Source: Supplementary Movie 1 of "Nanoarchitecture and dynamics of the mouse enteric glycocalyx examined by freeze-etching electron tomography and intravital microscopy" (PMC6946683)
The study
The authors examine the glycocalyx, the glycoprotein coat over the microvilli of mouse small-intestinal epithelium, using freeze-etching electron microscopy and tomography of tissue, fluorescent dextrans, and live imaging in anaesthetised mice.

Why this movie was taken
It is part of the live look at the mechanical properties of the coat. The small intestine of an anaesthetised mouse (wild-type, according to the text) was opened by a small incision and imaged by spinning disc confocal microscopy. Fluorescein-conjugated 3 kDa dextran (green) was put directly into the lumen and marks the fluid. Dark objects in the fluid are erythrocytes, which exclude the dye and come from vessels damaged by the surgery. Single panel; two villi and the lumen are labelled. The glycocalyx and microvilli carry no marker of their own here. The gut also moves with peristalsis and breathing. Printed clock 0.000 to 0.708 s; scale bar 5 µm. Some frames in the file are repeats.

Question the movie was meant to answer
How do erythrocytes in the lumen move and position themselves relative to the villus surface?

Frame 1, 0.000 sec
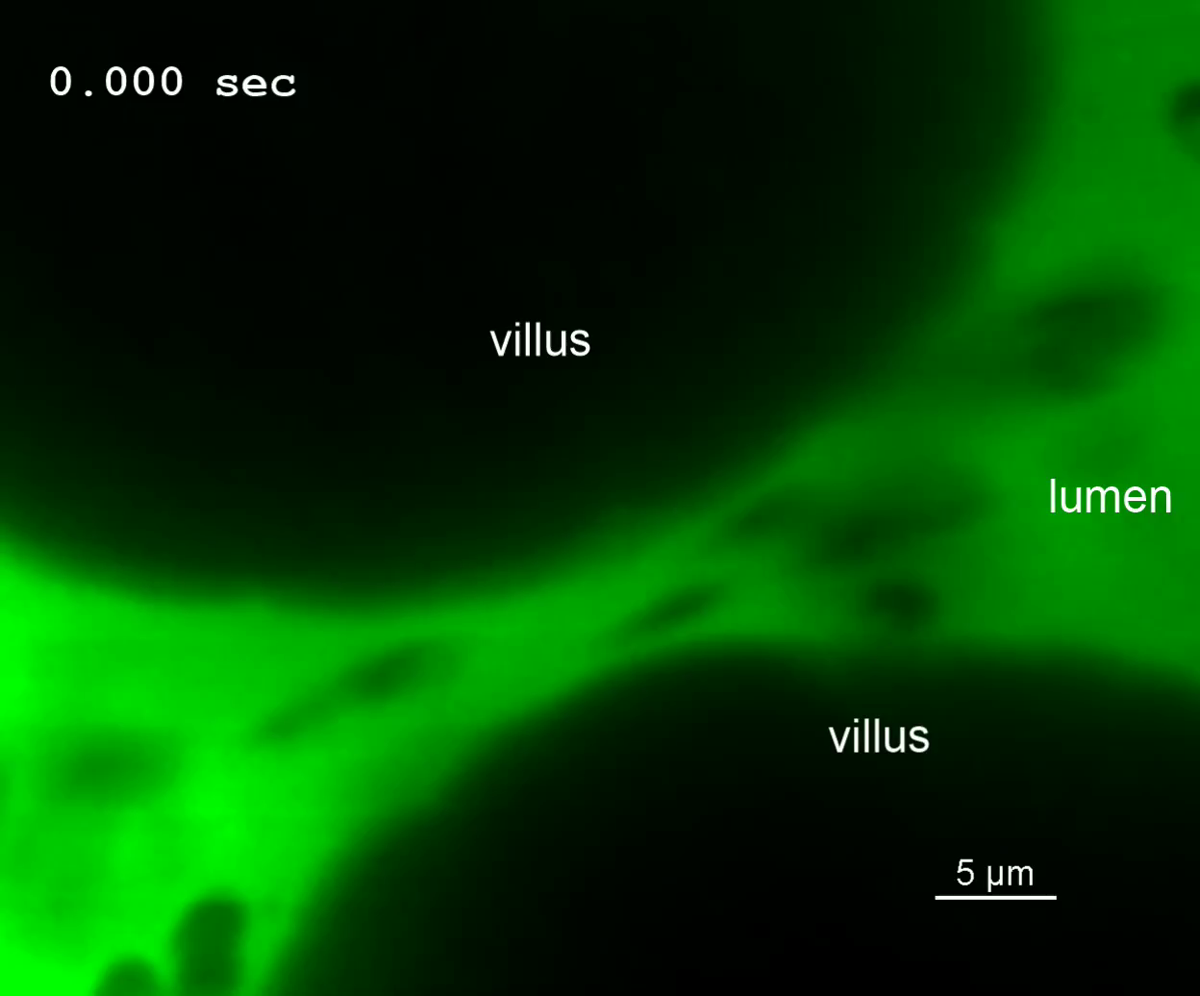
Two villi face each other across a narrow channel of luminal fluid. Each is covered by absorptive enterocytes whose microvilli carry a coat of membrane-anchored mucin-type glycoproteins. In healthy gut, this glycocalyx, about 1 µm thick in mouse small intestine (PMC12172626), lets nutrients reach the membrane while holding microbes away, and tight junctions seal the cells together. The 3 kDa dextran fills the lumen and leaves the villus interiors dark, as expected if little of it has crossed the epithelium. The coat itself is unmarked, and the soft fall in dextran at the villus edges could equally reflect blur from the curved surface, so its thickness cannot be read here.

Erythrocytes leaked from damaged vessels serve as accidental probes: deformable, micrometre-scale bodies that the flow can push toward the coat, testing whether they touch, stick or stay clear. Several already lie in the channel, which narrows to about 5.5-6 µm, about the roughly 6 µm diameter of a mouse red cell. Those in the constriction appear slender and lie along its axis, suggesting alignment with flow, edge-on viewing or squeezing, though motion during exposure could also stretch their outlines. Dextran-filled fluid still separates them from both villi. Two rounder, sharper cells sit near the flank of the lower villus and may be moving more slowly, but one frame cannot show motion.

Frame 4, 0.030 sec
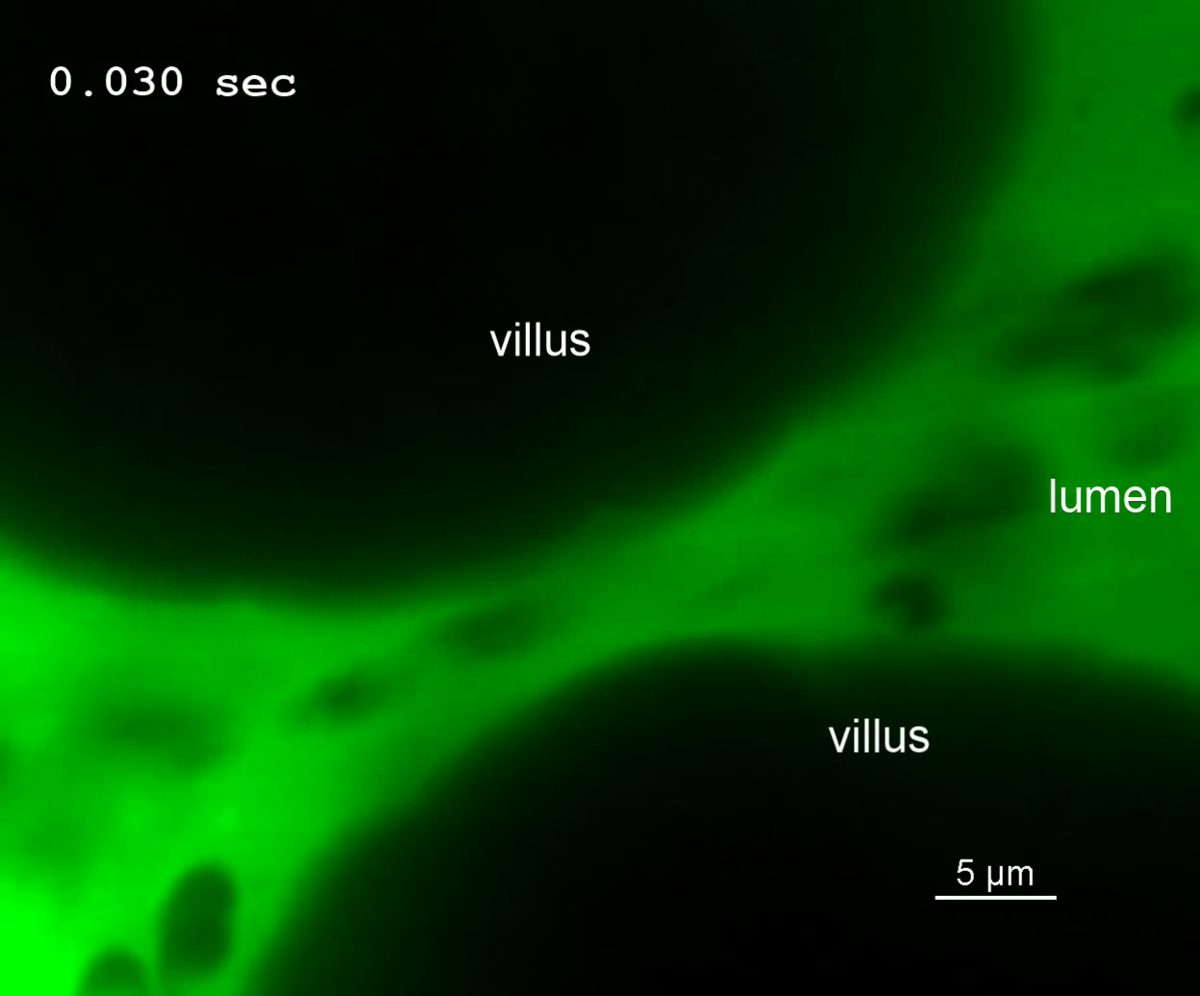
Fluid is moving quickly through the channel and carrying erythrocytes with it. Matched by position and spacing, the cells in the constriction seem to advance about 4-5 µm toward the wider lumen in 30 ms, roughly 150 µm/s. Identities are uncertain after such a large step, but cells on both sides of the narrowing shift the same way. Both villi shift only about 0.3-0.7 µm, in the opposite direction, so tissue movement cannot explain the transport. Peristalsis or breathing probably drives the flow.

The cell beside the crest of the lower villus moves less than 1 µm, and those by its flank only 1-2 µm. Flow slows toward a wall through viscous drag, so these cells need not be adhering. A thin dextran-filled gap still separates the crest cell from the epithelium, consistent with a non-adhesive coat but not proof of one. The longest "slender cell" noted earlier may have been two cells in line, so its shape is weak evidence of squeezing.

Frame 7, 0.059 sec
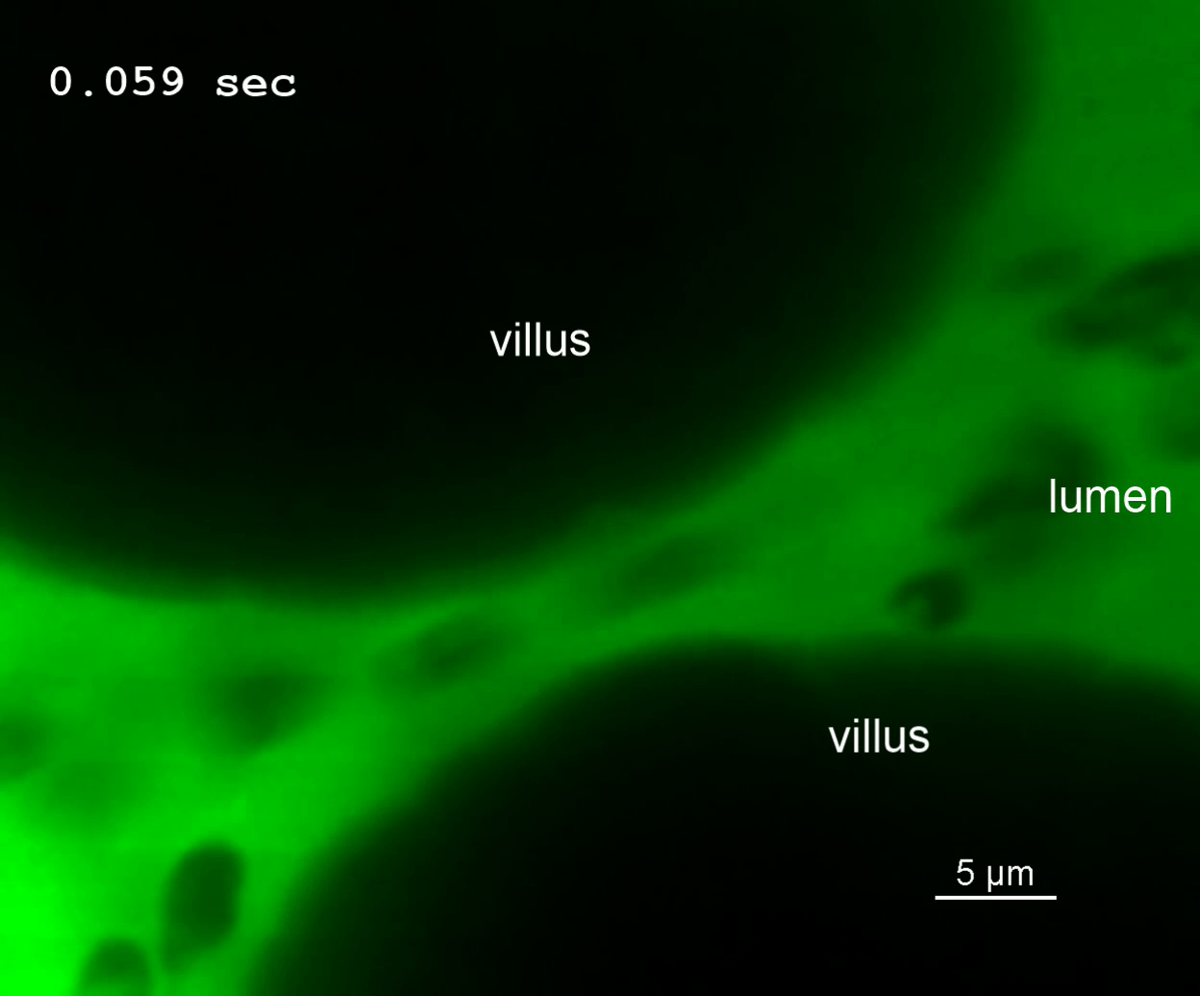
The channel keeps carrying erythrocytes toward the wider lumen, now with the villi almost still, so flow does not need the wall drift seen earlier at that moment; slow pressure from the gut wall could still drive it. Matched in order, the two cells upstream of the narrowing each advance about 4.7 µm in 29 ms (roughly 160 µm/s). The leading cell crosses the constriction, covering about 7.5 µm (about 250 µm/s), while cells beyond it advance only 2-3 µm. Fluid forced through a smaller cross-section should speed up, then slow as the channel opens. The leading cell's faint, elongated outline may partly be motion blur, and a dextran-filled margin remains on either side.

The crest cell advances about 0.9 µm along the nearly stationary epithelium, so it is not firmly stuck. Its internal contrast also changes, possibly through tumbling in the shear. The slow cells beside the lower villus's flank likewise fit wall drag, without needing adhesion to the glycocalyx.

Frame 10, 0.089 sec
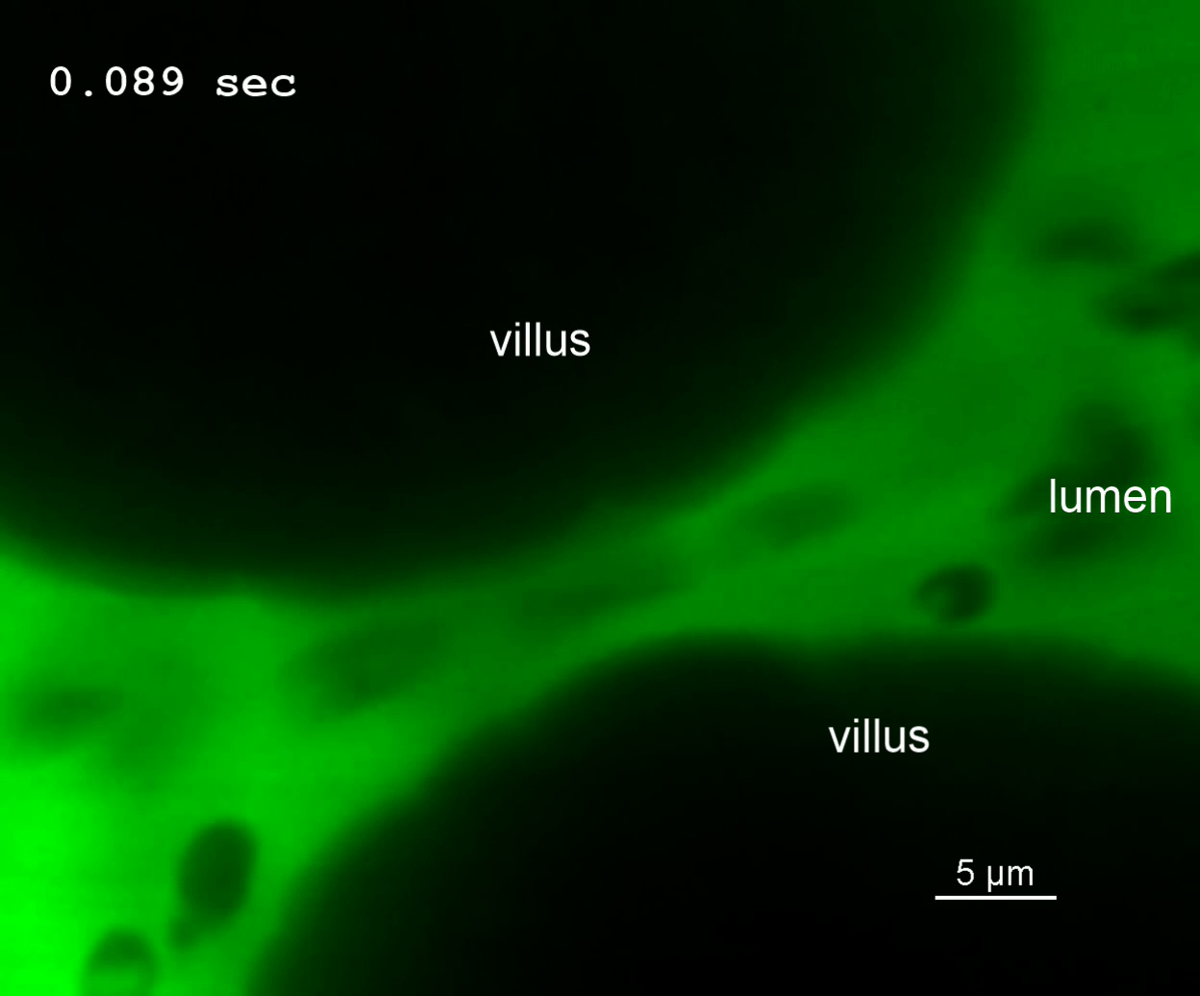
The luminal flow now shows the profile expected of fluid squeezed through a neck between two almost motionless villi. Matched in order, the erythrocytes move about 3 µm in 30 ms well upstream, 5 µm on entering, 6.4 µm through the constriction (roughly 210 µm/s), 5.4 µm on leaving, and 2-2.5 µm in the wider lumen. Spacing between successive cells grows on entry and shrinks on exit, so the stream stretches, then compresses. The faster cells have the fainter, longer outlines, so their blurred margins cannot exclude brief contact with the coat.

The crest cell advances about 1 µm, with dextran-filled fluid still beneath it and its paler interior changing again, consistent with rolling or tumbling in shear without firm attachment. It is only about 3 µm across, half a red cell's usual diameter, so it may be a fragment or a cell cut through its edge by the optical section.

Beside the lower villus's flank, one cell moves about 1 µm and its neighbour about 0.5 µm, although the neighbour is no nearer that wall in this plane. Drag from tissue out of view, slow local flow or tethering could explain the difference.

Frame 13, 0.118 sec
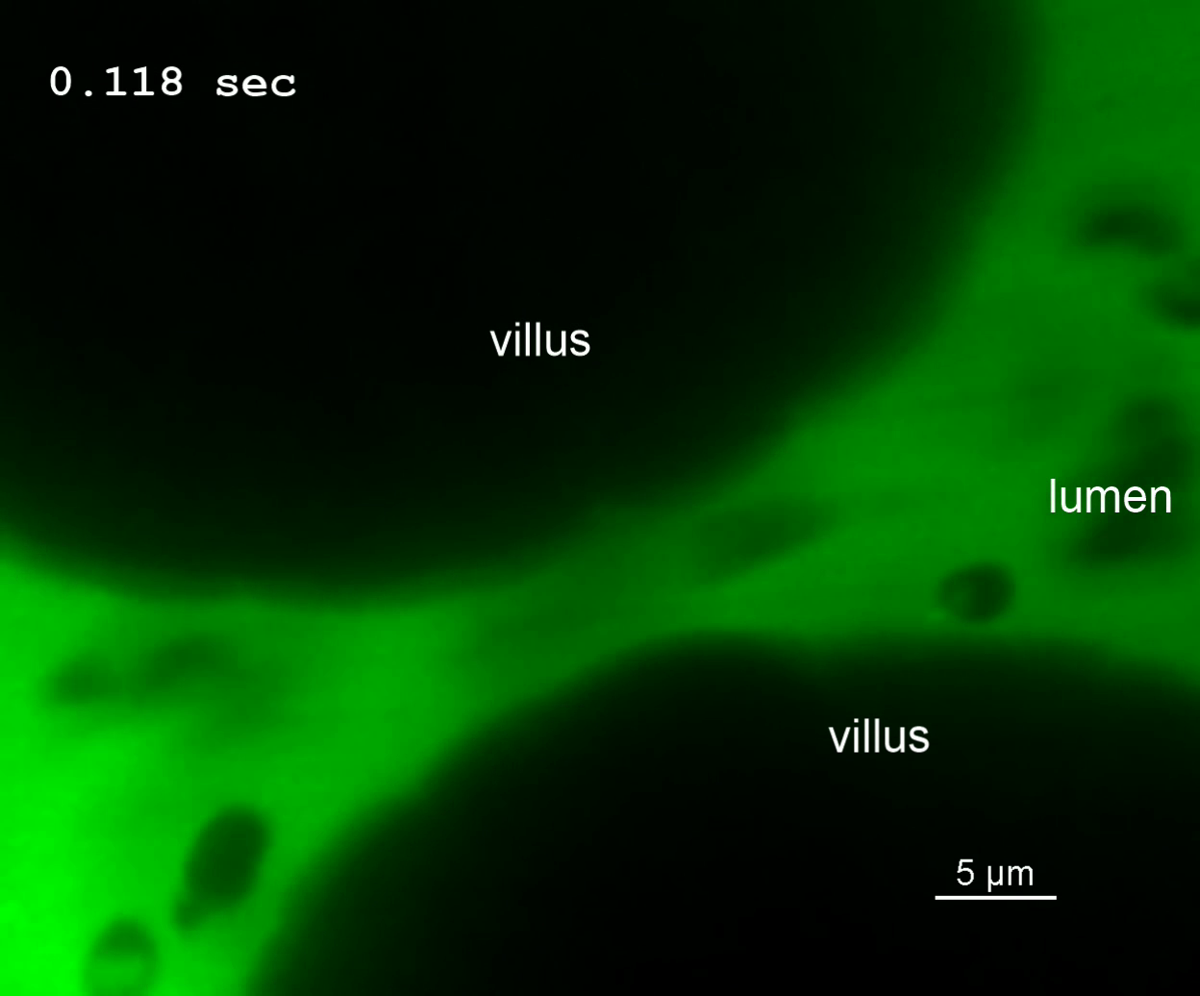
The flow through the neck continues while both villi stay almost still, but the stream there carries fewer distinct erythrocytes. Matched in order, the cell that was mid-constriction moves about 7 µm to its exit in 29 ms (roughly 250 µm/s), while cells in the wider lumen advance only about 2 µm. The cell following it is now at most a faint shadow in the neck. The one ahead has no clear counterpart at its expected position, so it probably left the focal plane. Upstream, new or refocused cells make individual matches unreliable.

The crest cell slides another 0.8-0.9 µm (about 30 µm/s) without sinking toward the epithelium; its pale interior patch has largely gone, consistent with continued turning. The visible gap persists, so the cell is moving along the coated surface without firm attachment, though the unmarked glycocalyx could lie within that gap.

By the lower villus's flank, the larger cell advances about 0.7 µm and tilts toward the neck, as shear could make it do. Its neighbour shifts only 0.2-0.4 µm, leaving slow local flow or tethering unresolved.

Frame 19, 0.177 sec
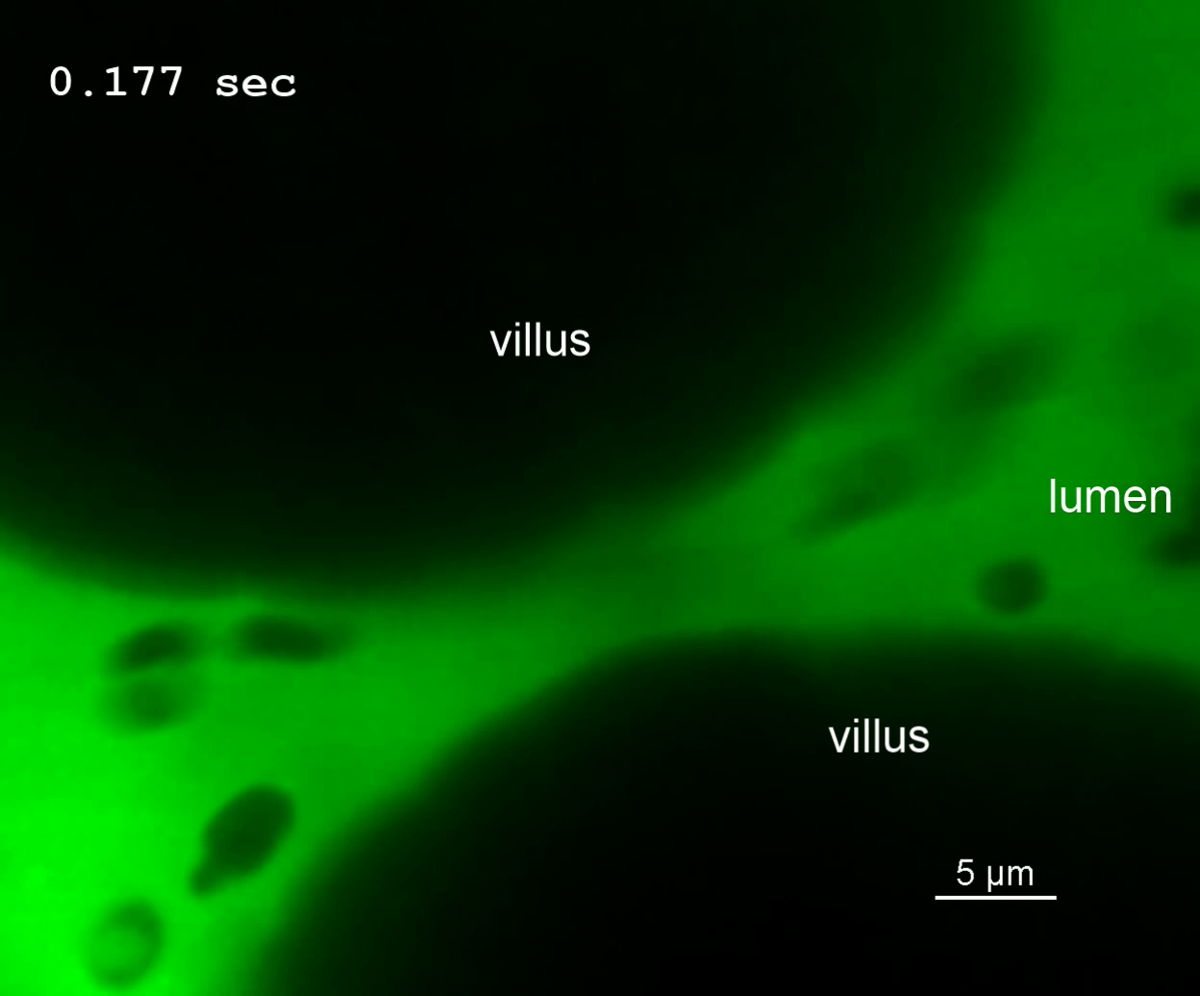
Erythrocytes keep leaving the neck, but the stream may be weakening. The faint shadow in the neck is probably a cell, because one emerges about where it should. It would have moved roughly 8-9 µm in the first 30 ms, then about 5 µm in the next. The cell ahead slows from about 6.7 to 5 µm. Widening explains some slowing, but the follower also leaves the exit more slowly than its leader did from nearly the same place.

Upstream, two cells advance only about 1-2 µm per step along the upper villus, long axes roughly parallel to it. Dextran still separates the leader from the visible edge by under about 1 µm, so wall drag could also explain their pace.

The crest cell slides about 1.5 µm with its gap intact. The larger flank cell also advances about 1.5 µm and keeps turning, its small rear projection (possibly deformed membrane or an adjoining fragment) travelling with it. Its neighbour moves about 0.7 µm relative to the villi, in the same direction as in earlier steps. Such steady creep (roughly 10 µm/s) argues against a firm tether to this villus, though a stretching one could still slow it.

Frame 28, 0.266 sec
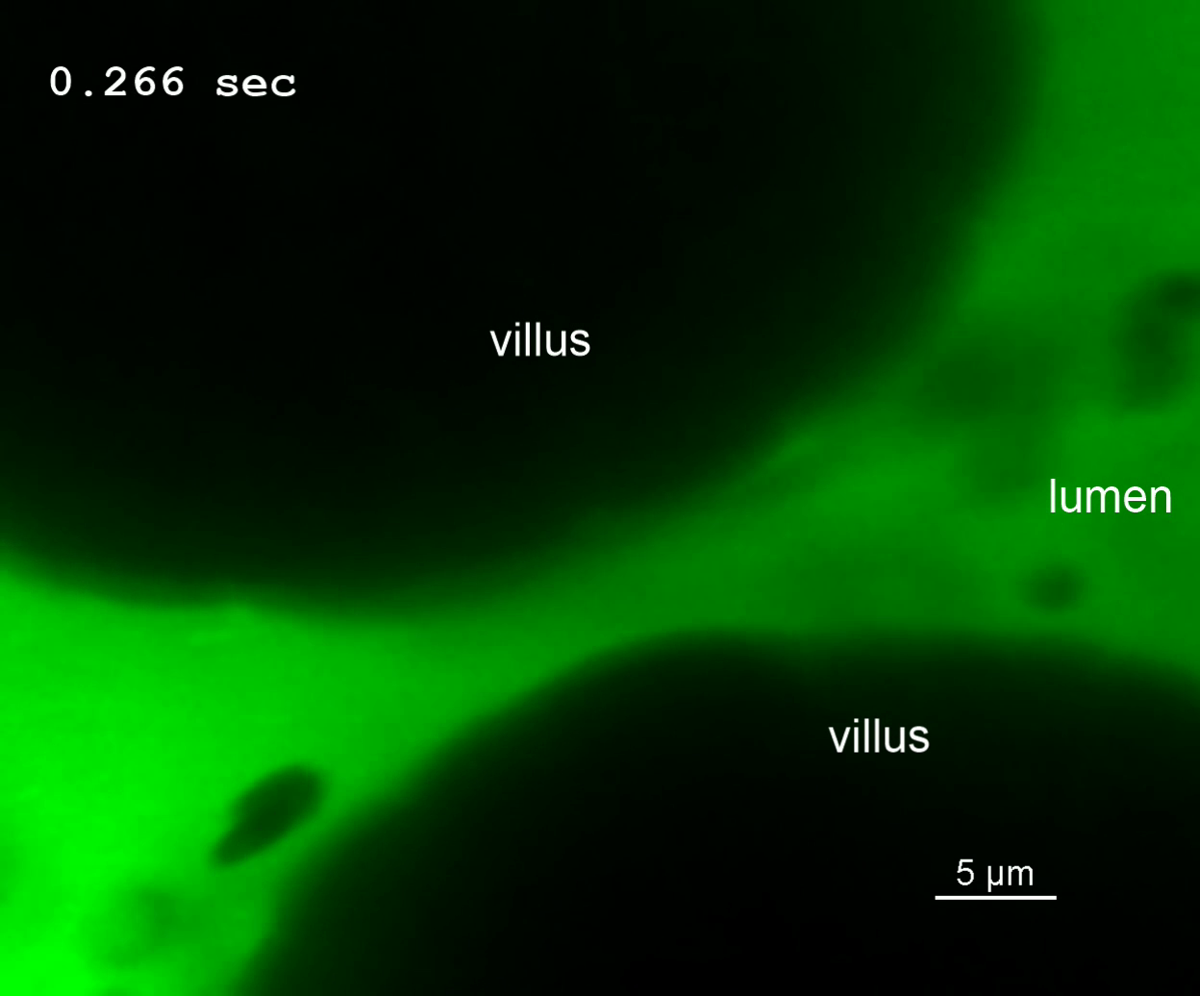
Luminal flow clears the last distinct erythrocytes from along the upper villus into the neck, leaving none visibly attached there. Three cells upstream advance about 2 µm in the first 30 ms, then the two that can still be followed move about 3-5 µm. Both villi shift back by about 1 µm in that first step, so relative to the tissue these cells already move about 3 µm, and only the one farther from the wall clearly speeds up. It overtakes its neighbour, as expected in sheared flow. The nearer cell's blurred margin merges with the villus edge, so brief contact with the coat cannot be excluded.

The channel itself begins to narrow, from about 5.8 to 5.2 µm. The villi may be closing in, or a slightly different depth may be coming into the plane.

The crest and larger flank cells shift slightly backward with the tissue, then move forward about 1 µm per step. The flank cell looks slimmer and lies along the epithelium, probably turning edge-on in shear, with fluid still separating them. The crest cell keeps its gap but looks smaller and fainter. The slow flank neighbour creeps about 1 µm relative to the tissue, then nearly disappears, probably by leaving focus; a firm tether is unlikely.

